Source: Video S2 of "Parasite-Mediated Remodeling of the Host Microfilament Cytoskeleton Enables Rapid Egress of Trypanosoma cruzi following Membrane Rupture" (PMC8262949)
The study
The authors infect cultured mammalian cells with trypomastigotes of the protozoan parasite T. cruzi, which multiplies inside the cell as amastigotes and turns back into motile trypomastigotes. They use live imaging, electron microscopy and actin staining to study how the parasites leave the host cell.

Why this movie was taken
To follow an infected Vero cell (monkey kidney epithelial line; G strain parasites according to the text) late in infection by confocal time-lapse at 37°C. Two panels show the same field: left, differential interference contrast (DIC); right, green, which should be CMFDA, although the frames do not name it. CMFDA becomes fluorescent and membrane-impermeant in the cytoplasm, so it reports whether the plasma membrane holds its contents. Straight lines in DIC look like the grid of the culture dish. Scale bar 20 µm. The printed clock runs from 0 to about 31 min 57 s over 81 frames, about 24 s apart (the paper states 20 s for the related figure).

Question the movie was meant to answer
How, and over what time, do parasites leave the host cell, and what happens to the cytoplasmic dye?

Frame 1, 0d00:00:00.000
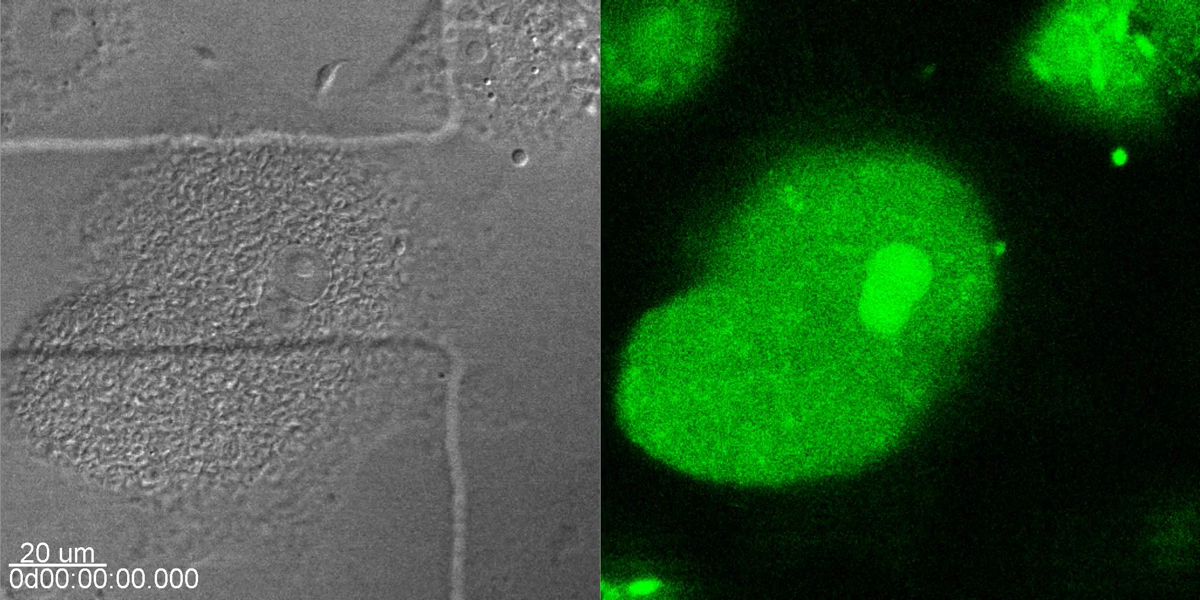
The system is a single Vero cell whose cytoplasm has been taken over by *T. cruzi*. After invasion, trypomastigotes are known to escape their vacuole, divide freely in the cytosol as amastigotes, then differentiate into slender, flagellated trypomastigotes that must cross the host plasma membrane to reach new cells. CMFDA tests how that barrier gives way. Host esterases and thiols trap the dye inside, so a sudden rupture should empty the cell quickly, whereas exit through small or resealing openings could let parasites out while much of the dye stays.

At this moment the infection is very late but the host still holds its contents. Densely packed, short curved bodies fill nearly the whole cell, which spans almost 90 µm, leaving two touching nuclei as smooth islands: a larger one about 13 µm wide with a clear nucleolus, and a smaller one pressed against it. The host is therefore probably one binucleate cell, though two closely overlapping cells are possible. A still frame cannot show whether these parasites are swimming, nor their exact stage. CMFDA fills the cell and stops at its border against dark medium, so there is no sign of gross leakage. The brightest dye, a two-lobed body, coincides with the two nuclei, probably because parasites are excluded there and nuclear proteins bind the dye through their thiols. A slender curved body outside the cell is probably a free trypomastigote.

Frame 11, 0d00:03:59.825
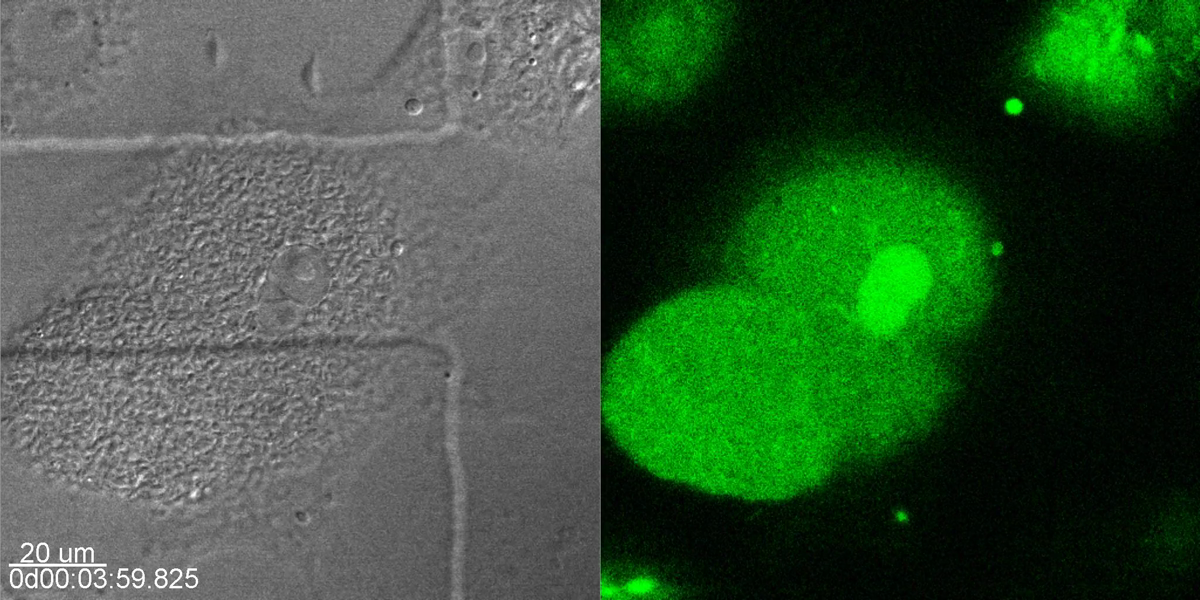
The host cell is changing shape while still holding its cytoplasm. The lobe away from the nuclei bulges outward by roughly 3 µm over four minutes, gradually rather than in a burst, and now comes close to the edge of the field. Meanwhile the nuclear lobe's long flank begins to draw in, by about 2 µm so far, and the cell's labelled area in the slice hardly changes, so the host is probably redistributing its bulk toward the swelling lobe rather than gaining volume. Yielding cortex on the swelling side or contraction on the other could do this; nothing here reports actin. CMFDA stays high in the swelling with a sharp border, and a cleft now separates the lobes more clearly. The nuclear lobe looks slightly dimmer, but a neighbouring cell dims too, so much of that is a small focus change. A rupture should have dimmed the whole cell.

Inside, the parasite pattern rearranges between frames, which suggests they are moving, though individuals cannot be followed. The slender bodies outside change posture but were present from the start, so they are not evidence of exit. No parasite is seen crossing the host membrane yet.

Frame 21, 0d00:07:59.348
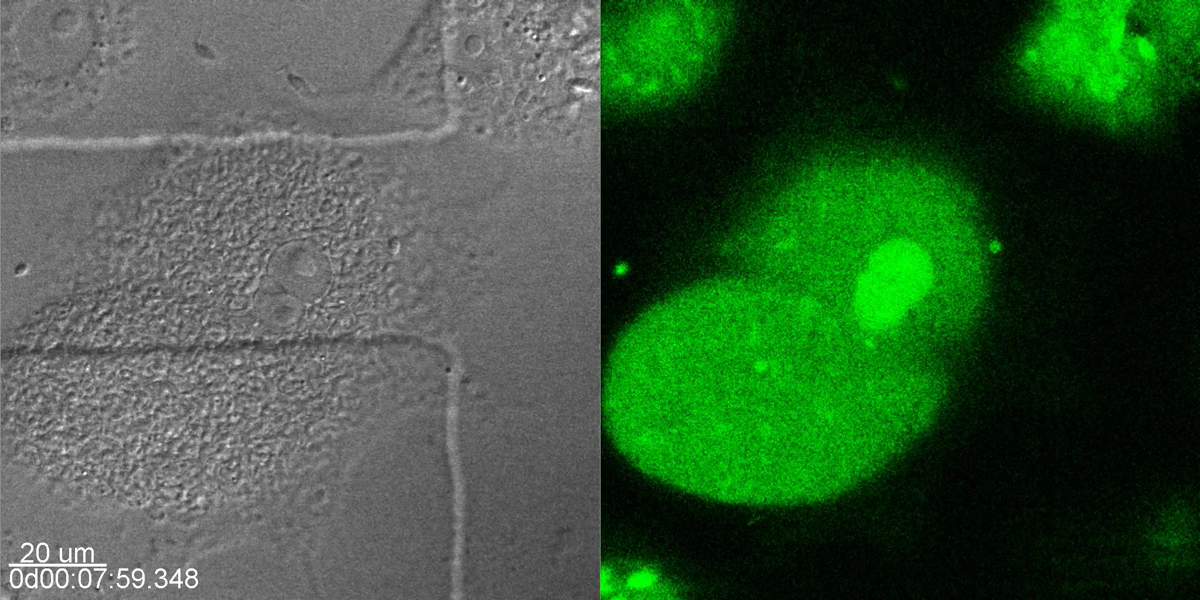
The host keeps remodelling while holding its cytoplasm: the lobe away from the nuclei rounds into a swelling as the nuclear lobe's long flank draws in. Both the packed parasites and the dye along that flank now end about 2–4 µm closer to the nuclei than at the start, where a smooth concave edge is forming. High CMFDA signal spreads some 15–20 µm from the swelling into the dimmer flank below the nuclei, mostly by about 6 min 50 s, and the notched outline becomes a smooth oval. The cell is probably shifting its bulk and height, with a raised dome filling more of the confocal slice. In *T. cruzi* infections the host cytoskeleton is reported to destabilise shortly before rupture [PMC13228002], but no actin is labelled here.

The intensity step between the lobes persists for minutes. Freely connected cytosol should even out a mobile dye sooner, so the step probably reflects height, parasite packing or a membrane between overlapping cells, rather than a real concentration difference.

CMFDA stays bright around the nuclei, arguing against rupture. A free parasite outside keeps changing posture within a few micrometres, trailing a thin extension that is probably its flagellum, so it may be attached there. Small bright bodies appear and vanish in the medium, but none can be traced to an exit through the host membrane.

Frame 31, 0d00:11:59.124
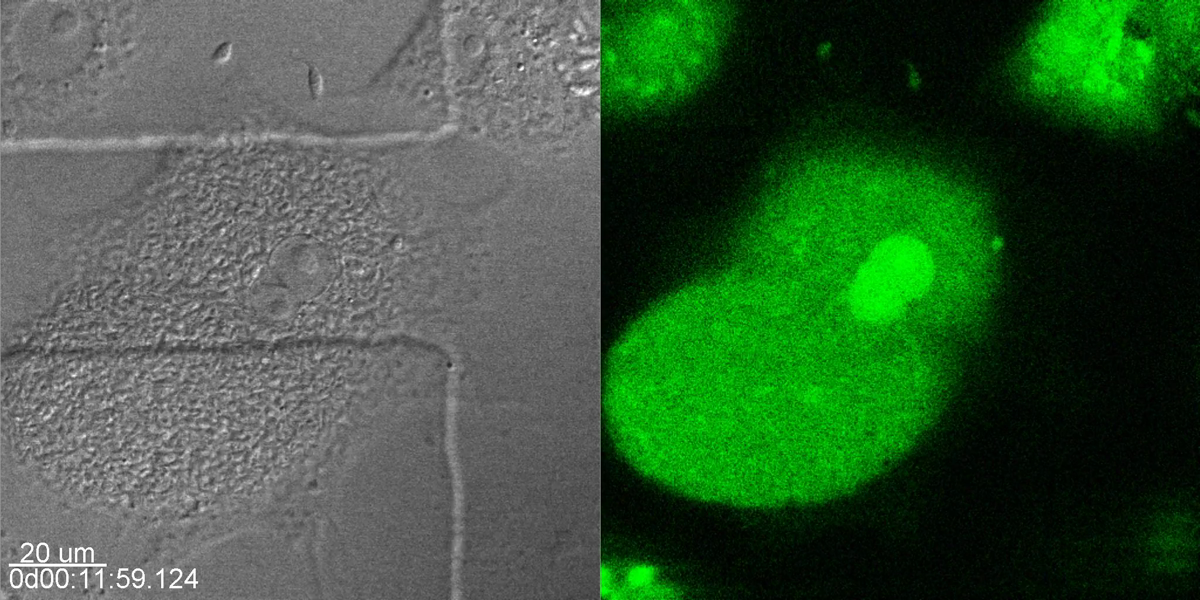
The host cell still holds its cytoplasm at 12 minutes, so its membrane remains an effective barrier. CMFDA stays high in both lobes and around the nucleus, with no progressive loss, and the packed parasites keep changing arrangement, consistent with movement inside a closed cell.

The lobes keep their intensity step until at least 11 min 11 s, then by 11 min 59 s the border softens and the cleft fills. Gradual spreading of the raised dome could do this, as could cytosol mixing. However, free parasites and the host's interior also sharpen in this frame, so a small focus shift may account for much of it.

Slender parasites outside the host carry faint CMFDA, and a brighter curved one appears beside the neighbouring cell around 8 min 47 s and soon leaves. They may have come from labelled cells or taken up dye themselves; none is seen crossing this host's membrane.

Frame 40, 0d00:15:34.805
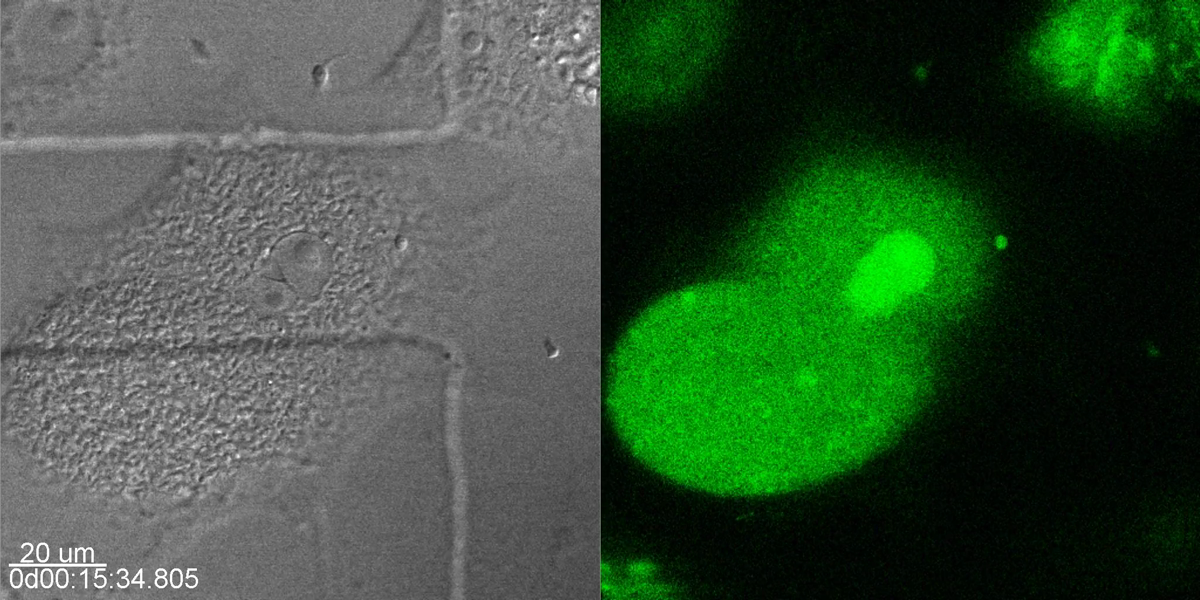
The host cell keeps its cytoplasm, so parasites are still confined behind a working membrane more than 15 minutes into the recording. CMFDA stays high in the swollen lobe and around the nucleus. The nuclear lobe looks dimmer and softer-edged, but an uninvolved neighbour dims too, which points to a small focus change rather than leakage.

The border between lobes is clear again by 13 min 10 s, so its softening at 12 minutes was mostly focus, not cytosol mixing. The step that keeps returning favours a lasting difference in height or a membrane between overlapping cells.

A round, dye-rich body about 3 µm wide appears at the rim of the swollen lobe at 13 min 10 s, and similar spots recur at changing positions. These may be parasites or vesicles passing through the slice. Another dye-bearing body stays at the nuclear lobe's margin, as before. Slender, faintly labelled parasites visit the medium nearby between 12 min 47 s and now, which fits swimming, but none can be traced back across this host's membrane.

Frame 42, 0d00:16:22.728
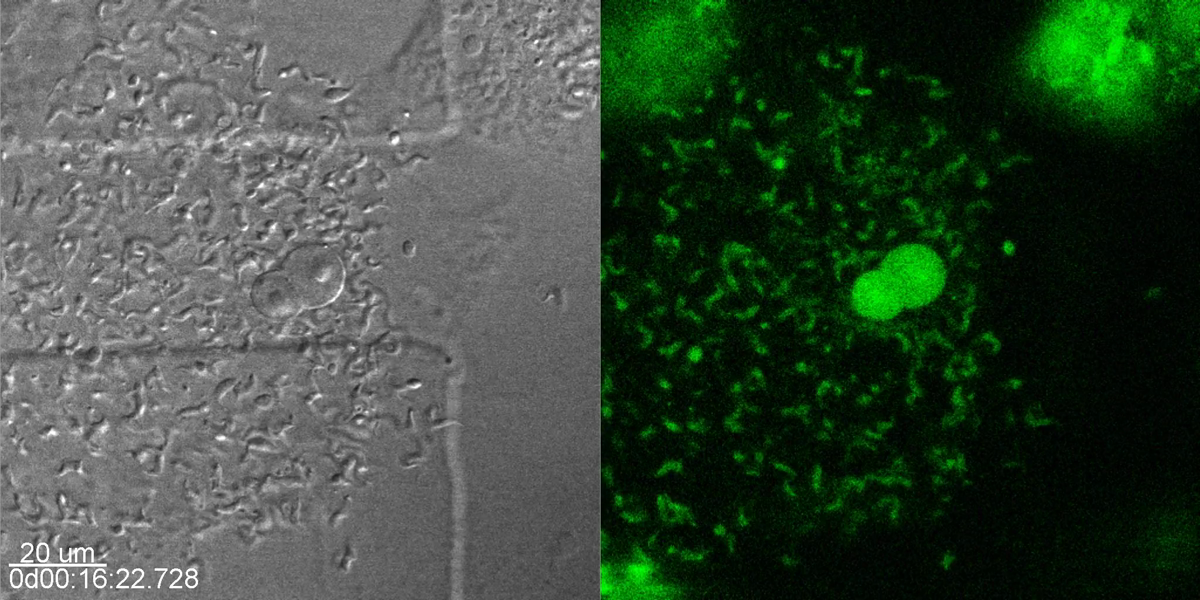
The host cell ruptures, and within 48 seconds the parasites go from confined to free. Failure begins along the long flank of the nuclear lobe, the side that had been drawing in, and includes the adjoining shoulder of the swollen lobe: by 15 min 58 s parasites spill out there and the diffuse CMFDA between them fades. Dye loss is graded, roughly half near the open flank on both sides of the cleft, about a fifth in the middle of the swollen lobe and a tenth at its far side, where the rim is still sharp. A gradient that crosses the cleft suggests connected cytoplasm draining through one opening, though separate tears in two overlapping cells are not excluded. By 16 min 22 s both lobes have emptied, and slender, curved parasites lie scattered well beyond the former border. Uninvolved neighbours stay labelled, which rules out bleaching or focus. Such complete loss argues against small, resealing pores. Probably a weakened cortex tore and the opening spread, helped by parasite movement or internal pressure; the tear itself is not resolved.

The parasites carry their own CMFDA, so their membranes apparently remain intact. The two nuclei also persist, their angular, crowded outlines becoming smooth and round as the surrounding parasites leave.

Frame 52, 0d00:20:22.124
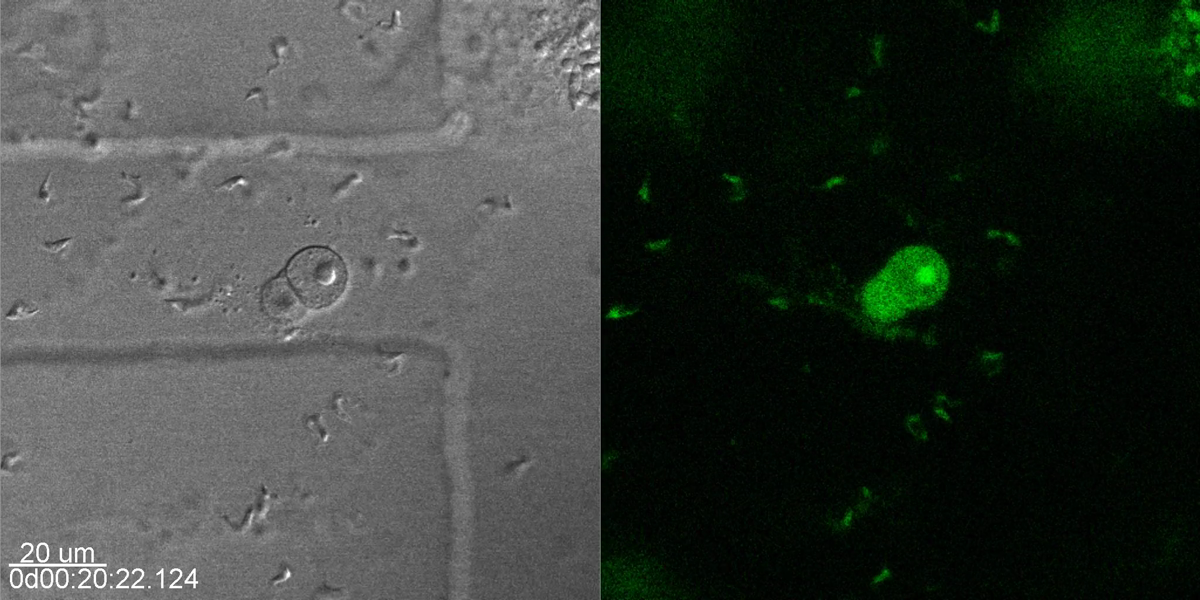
The released parasites disperse, leaving the host as a dead remnant. Hundreds of slender bodies thin steeply by about 18 min 20 s, then more slowly to a couple of dozen. They change place and curvature between frames, as expected of flagellar swimming by trypomastigotes, and carry CMFDA throughout, so their own membranes remain intact. They leave in many directions, with no sign of a single exit route; some have probably also swum above or below the optical slice.

The host does not reseal: its cytoplasmic CMFDA never returns. Two touching nuclei remain with a faintly labelled tuft of debris, probably cytoskeleton and membrane scraps, which parasites are still visiting. Nuclear dye falls by roughly 30% over these four minutes while the nucleolus in the larger nucleus keeps its brightness and so stands out from 17 min 10 s. This suggests that mobile nuclear dye is leaking out through the now open cell, leaving a protein-bound pool. A focus shift at 17 min 10 s, when neighbours dim and details sharpen in one step, accounts for part of the drop, but the decline continues after it. Bleaching is unlikely to explain it, since the intact swollen lobe held a steady signal for 15 minutes.

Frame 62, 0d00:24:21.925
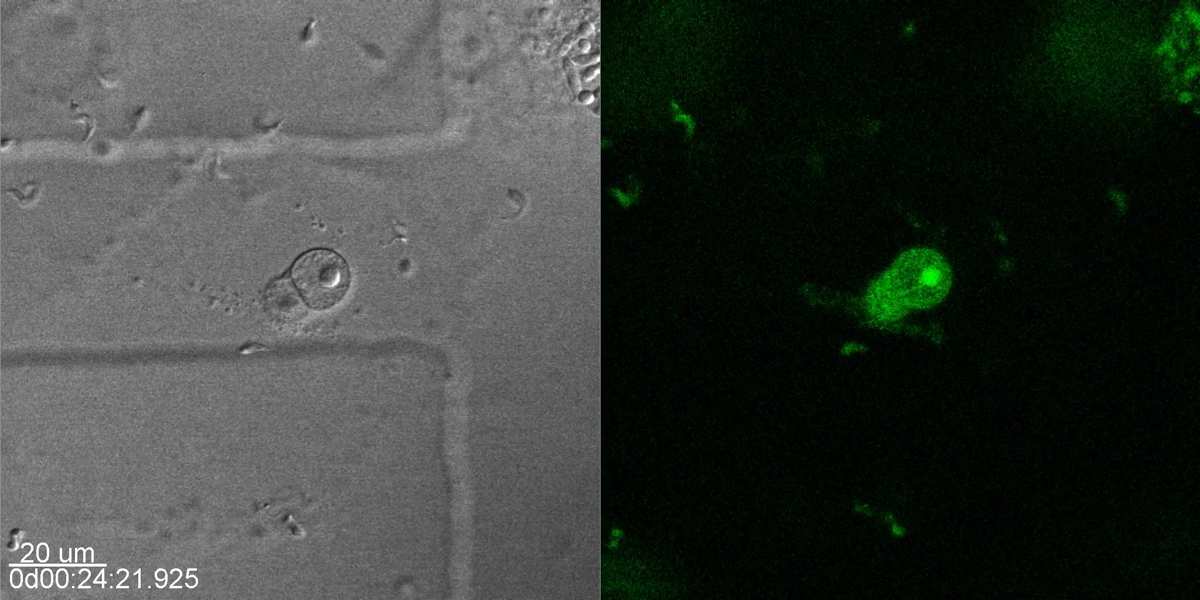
The released trypomastigotes keep swimming away, and nothing replaces them because their host is already an empty, open remnant. Dye-bearing parasites in the slice fall from roughly twenty to about eight over four minutes, with fluctuations as individuals enter and leave focus. Those that remain still hold CMFDA and change place and curvature, so they stay intact and motile eight minutes after rupture. Parasites visit the debris tuft until about 21 min 58 s. A few stay around one patch of substrate away from the nuclei, perhaps held by adhesion or debris.

The two nuclei keep their shape, so the larger structures outlast the plasma membrane. Nuclear dye falls by only about another tenth while the nucleolus stays bright, so the loss of loosely held dye is slowing and a tightly bound pool remains. The tuft's main arm keeps its reach; fainter wisps beyond it disappear, which may have been debris or out-of-focus parasites. Host cytoplasmic dye does not return, further evidence against resealing.

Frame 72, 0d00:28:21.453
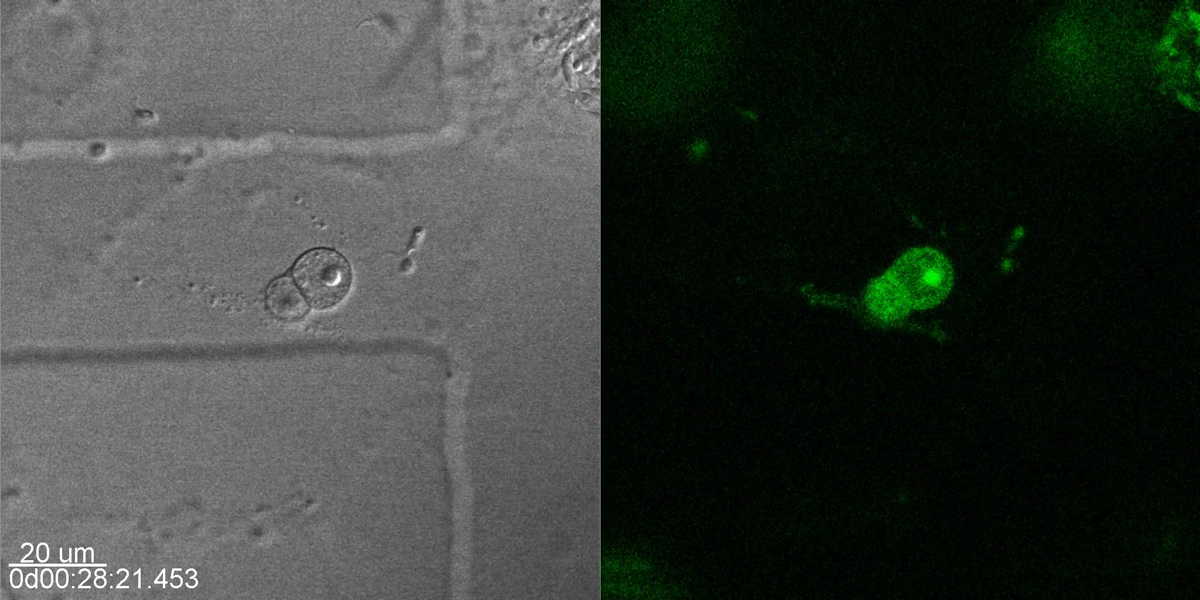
The released trypomastigotes have almost all left, and the host remains an open, dead remnant. Dye-bearing parasites in the slice fall from about eight to only a few. The substrate patch away from the nuclei loses its last parasites by 26 min 21 s, so any hold there was temporary. Beside the larger nucleus, a slender parasite keeps changing posture within a few micrometres in nearly every frame. It may be one individual attached by its flagellum or cell end to a small round body, or successive visitors. The round body is probably the one that sat at the nuclear lobe's margin before rupture and was displaced a few micrometres when the cell opened. CMFDA in such parasites shows that some remain intact 12 minutes after rupture.

The two nuclei stay pressed together with a clear line between them. Their dye barely falls further, which fits a remaining pool bound to protein. The debris tuft also reaches as far as before, so the remnant has become stable. The host's cytoplasmic dye has not returned.

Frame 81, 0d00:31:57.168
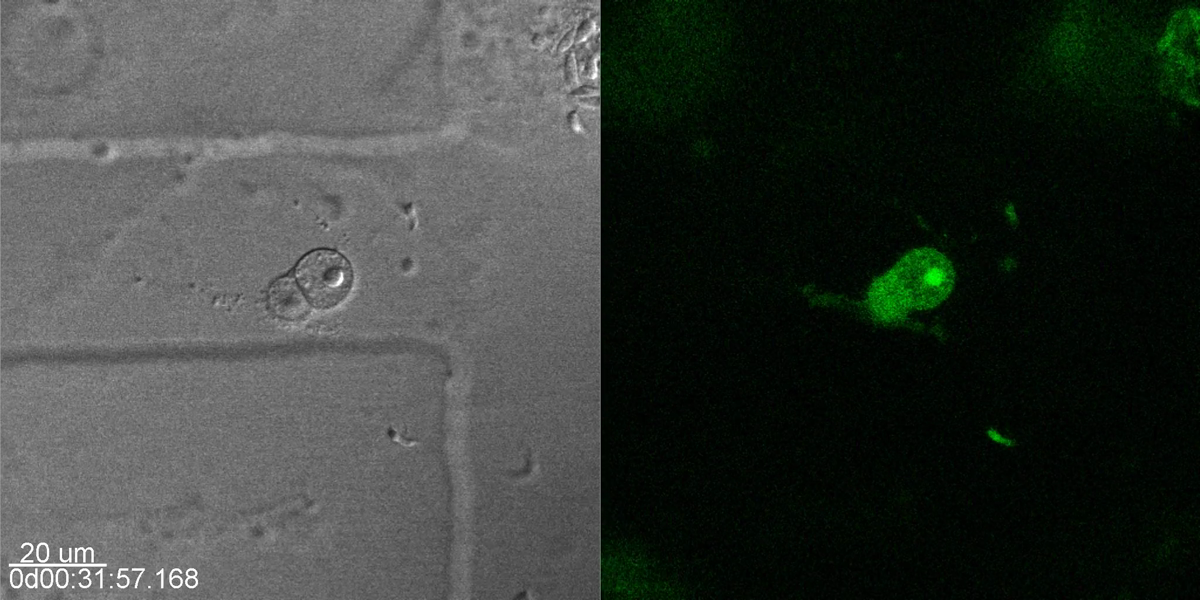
The system has reached its end state: the host is an open remnant and its trypomastigotes have gone, with only occasional swimmers crossing the slice. Nearly sixteen minutes after rupture, the host's cytoplasmic CMFDA has not returned, while both nuclei keep their outlines. They hold about half the dye signal they had just before rupture, nearly unchanged in these last minutes, with the nucleolus brightest, as expected of protein-bound label.

One slender parasite beside the larger nucleus keeps shifting around the same small round body, which stays put. It lies between that body and the nucleus at 30 min 21 s, and by 31 min 09 s has swung about a quarter turn to one side. This favours a tethered individual, although it is absent at 28 min 45 s and ends about 10 µm away with no visible link, so successive visitors remain possible.

A curved parasite below the remnant still holds bright CMFDA, while another nearby shows little, perhaps through focus or a different origin. Overall, the movie supports one abrupt, irreversible host rupture that spares the parasites' own membranes; what weakened the host cortex is not shown.

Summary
*T. cruzi* turns the host cytoplasm into a crowded nursery, and the parasites must then cross the host plasma membrane to spread. CMFDA, trapped inside, reports whether that membrane holds. At time zero, parasites pack nearly the whole ~90 µm Vero host around two touching nuclei, and the dye ends sharply at the cell border. Over the next 8 minutes one lobe rounds into a swollen, sharply outlined dome while the nuclear lobe's long flank draws in by 2–4 µm, probably because the cell redistributes its bulk and height. The host still holds its dye at 15 min 34 s. By 15 min 58 s the cell opens along that same flank, and by 16 min 22 s the whole cytoplasm has emptied and slender parasites lie scattered. The parasites keep CMFDA and change place and curvature, as expected of swimming trypomastigotes. They thin to a couple of dozen by 20 minutes and about eight by 24 minutes, leaving debris and two nuclei that lose about half their dye and then level off. Diffuse cytoplasmic dye never returns, so the host does not reseal.

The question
In this cell, parasites leave through one abrupt, irreversible rupture rather than one by one through an intact membrane. The host holds its dye at 15 min 34 s, spills parasites along one flank at 15 min 58 s and is empty at 16 min 22 s, so the transition takes at most 48 seconds; dispersal then takes minutes. Diffuse cytoplasmic CMFDA disappears, while parasites and nuclei keep some. The pace varies between cells: in the paper's companion movie with propidium iodide (Video S3), parasites are already outside before nuclear propidium iodide rises, and the cytoplasmic CMFDA fades over about five minutes. The movie answers timing and dye fate clearly, but mechanism only partly. Frames 24 seconds apart do not resolve the tear, its cause or any brief small leak before it, and this is a single host.

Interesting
The flank that opens is the one that drew in during the first 8 minutes, seen both in the packed parasites and in the dye. Local cortical contraction or loss of support could thin it and mark where the tear starts, or the match could be chance in one cell. I am fairly sure of the retraction, unsure of the link. Live actin and membrane markers in many hosts, scoring retraction against rupture site, would test it.

At 15 min 58 s dye is lost by about half near the open flank on both sides of the cleft but only about a tenth at the far side of the swollen lobe. This favours one connected, binucleate cell draining through one opening over two overlapping cells, where a membrane should keep one side full. I am moderately sure. Faster imaging with a membrane marker, and photobleaching one lobe beforehand, would distinguish these.

The nuclei lose about half their dye after rupture, mostly within four minutes, while the nucleolus stays as bright. Mobile dye probably escapes and protein-bound dye remains. A focus shift at 17 min 10 s contributes, but bleaching is unlikely because the intact cell held a steady signal. I am fairly sure of the loss, less of its size. Z-stacks, and permeabilising uninfected labelled cells, would help.

